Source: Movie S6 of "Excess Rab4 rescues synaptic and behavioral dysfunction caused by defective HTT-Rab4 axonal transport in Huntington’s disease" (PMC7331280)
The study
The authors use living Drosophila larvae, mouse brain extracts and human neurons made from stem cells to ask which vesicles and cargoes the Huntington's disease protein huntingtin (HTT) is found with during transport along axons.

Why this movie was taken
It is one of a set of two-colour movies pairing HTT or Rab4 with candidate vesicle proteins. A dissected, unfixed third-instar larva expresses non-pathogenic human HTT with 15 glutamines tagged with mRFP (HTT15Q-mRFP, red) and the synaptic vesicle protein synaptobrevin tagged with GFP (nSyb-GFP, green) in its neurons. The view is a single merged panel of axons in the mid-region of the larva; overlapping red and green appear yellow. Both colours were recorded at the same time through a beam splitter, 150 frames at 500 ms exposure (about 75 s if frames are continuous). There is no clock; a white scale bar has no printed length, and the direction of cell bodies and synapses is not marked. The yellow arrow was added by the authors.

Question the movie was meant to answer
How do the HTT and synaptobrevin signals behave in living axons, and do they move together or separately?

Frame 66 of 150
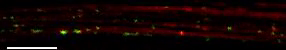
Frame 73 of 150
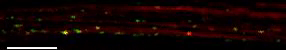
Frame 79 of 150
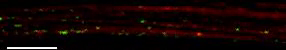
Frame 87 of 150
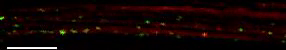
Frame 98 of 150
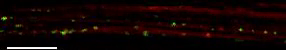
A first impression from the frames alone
One HTT-dominated focus runs out and back, outward in steps and back more smoothly and faster. After a long period of small shifts both ways, the focus advances in steps with rests until about frame 109. It then reverses and covers a similar distance back in fewer frames, with few pauses. It looks mixed only after the return has begun, so visible nSyb contact did not precede the reversal. Opposing motors would explain reversal (established in other systems). Different engagement of the two motor sets on one HTT cargo is inferred.

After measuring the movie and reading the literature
One huntingtin spot goes out and back
One huntingtin spot travels haltingly along a fly nerve fibre and returns with fewer rests, but it carries the synaptic vesicle protein both ways, and the authors already plotted this very journey.

Vesicles in axons are pulled by opposing motors and often pause and turn round (established). The first reader saw one huntingtin-rich spot creep outward, turn and return faster, seemingly gaining synaptobrevin on the way back, and inferred that its motor sets engage differently. That inference needs many spots of known polarity and motor knock-downs. This movie offers one spot and one journey, so it cannot be tested here.

The journey is real. The spot is followed in 150 of 150 frames: 36.5 px right between frames 66 and 109, then 45.6 px left by frame 134, with drift no more than 0.15 px. The difference lies mainly in resting: 24 of 43 outward steps are near zero, 5 of 24 on return. Best running speeds are close, 2.73 and 3.06 px per frame. Moving steps are somewhat longer on the return (1.95 v 2.60, p = 0.015, optimistic), but not across the whole track (p = 0.13). In other movies 0 of 4 huntingtin tracks ran faster leftward; 2 of 2 Rab4 tracks did.

The synaptobrevin claim is wrong. Green above local background is present in 9 of 9 time windows, at 0.35-0.56 of the red excess; a nearby red-only huntingtin spot gives 0.05-0.13 where it could be measured. Green is strongest at frames 1-3 and 34-37. The mixed look at frame 115 is a second small spot, which meets the focus after its turn at 109-111. In the compressed movie that small spot seems to vanish, which could suggest capture. The authors' kymograph shows it crossing and continuing, and the focus gains no lasting green.

The source paper already holds the result. Fig. 2a shows this trajectory continuous in both the synaptobrevin and huntingtin kymographs and marks it as co-migrating. Its header puts the synapse on the right, so the return is probably retrograde. Fig. S4 gives huntingtin averages by direction, about 1.2 and 1.3 um per second, with slightly fewer pauses retrograde, a small lean in the reader's favour. Fig. 3 reports that lowering kinesin-1 or dynein slows Rab4 vesicles.

Seen: one carrier with both proteins going out and back, with unequal resting. Untested: why it turned, why it rested, and which motors acted. The ordinary reading is bidirectional transport already plotted by its authors; I claim nothing about huntingtin carriers in general. The nearest other paper opened, PMC3610688, found the opposite speed asymmetry for a fly huntingtin fragment in rat axons.

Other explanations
1. Direction-specific motor engagement on this cargo (the reader's inference), about 6%. For: 24 of 43 v 5 of 24 near-zero steps; 2 of 2 S4 Rab4 tracks faster leftward; slight lean in Fig. S4c. Against: n = 1, close peak speeds, 0 of 4 HTT tracks in other movies.
2. Outgoing and returning spots differ, about 1%. A second spot meets the focus at 115-117, but the turn (109-111) comes earlier and the large red spot is continuous; in the authors' merge the small green line crosses and goes on.
3. The small spot was captured and carried back, about 2%. For: the compressed movie shows no emergent spot (green 0.6-1.3 on predicted lines, v 43.8 incoming). Against: Fig. 2a shows the line continuing right after the crossing, and there is no lasting green gain.
4. Green is bleed-through: unlikely, since the red-only neighbour gives 0.05-0.13 v 0.35-0.56; the authors report checking bleed-through.
5. Drift, splice or repeated frames: excluded.

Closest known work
PMC7331280 (source, opened): plots this very track and gives directional averages; it does not compare the two legs of this one vesicle, which is the only remainder.
PMC3610688 (opened): fly HTT fragment moves both ways in rat axons, 2.7 um/s anterograde v 1.3 retrograde; same kind of measurement, other cell and construct, opposite asymmetry.
PMC10365837 (opened): HTT phosphorylation recruits KIF1A and raises anterograde transport of VAMP2 vesicles in mouse neurons; a tested HTT motor bias, not single-vesicle reversal.
PMC4039462 (abstract opening only): bidirectional motility of six cargoes in fly neurons.
PMC7873188 (abstract opening only): synaptic vesicle precursors pause at microtubule ends.
New beyond these: nothing established.

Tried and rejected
NSyb acquired only on return: rejected. Contact at 115 triggers the turn: rejected, the turn comes first. Capture of the small spot: the movie alone suggested it, but Fig. 2a shows passage. My search for an emergent spot is not decisive, since the movie's compression can hide it: null searches from other start times scored 1.9-16.5 and the real one 1.0-2.2. Drift and splice: rejected. My first draft counted an S3 track that was the green APP channel as huntingtin; replaced by the red channel, where x165 gave 2.67 right v 2.12 left; a second red seed (x75) did not follow a track and is left out. Conversion to um/s not attempted: the scale bar has no length.

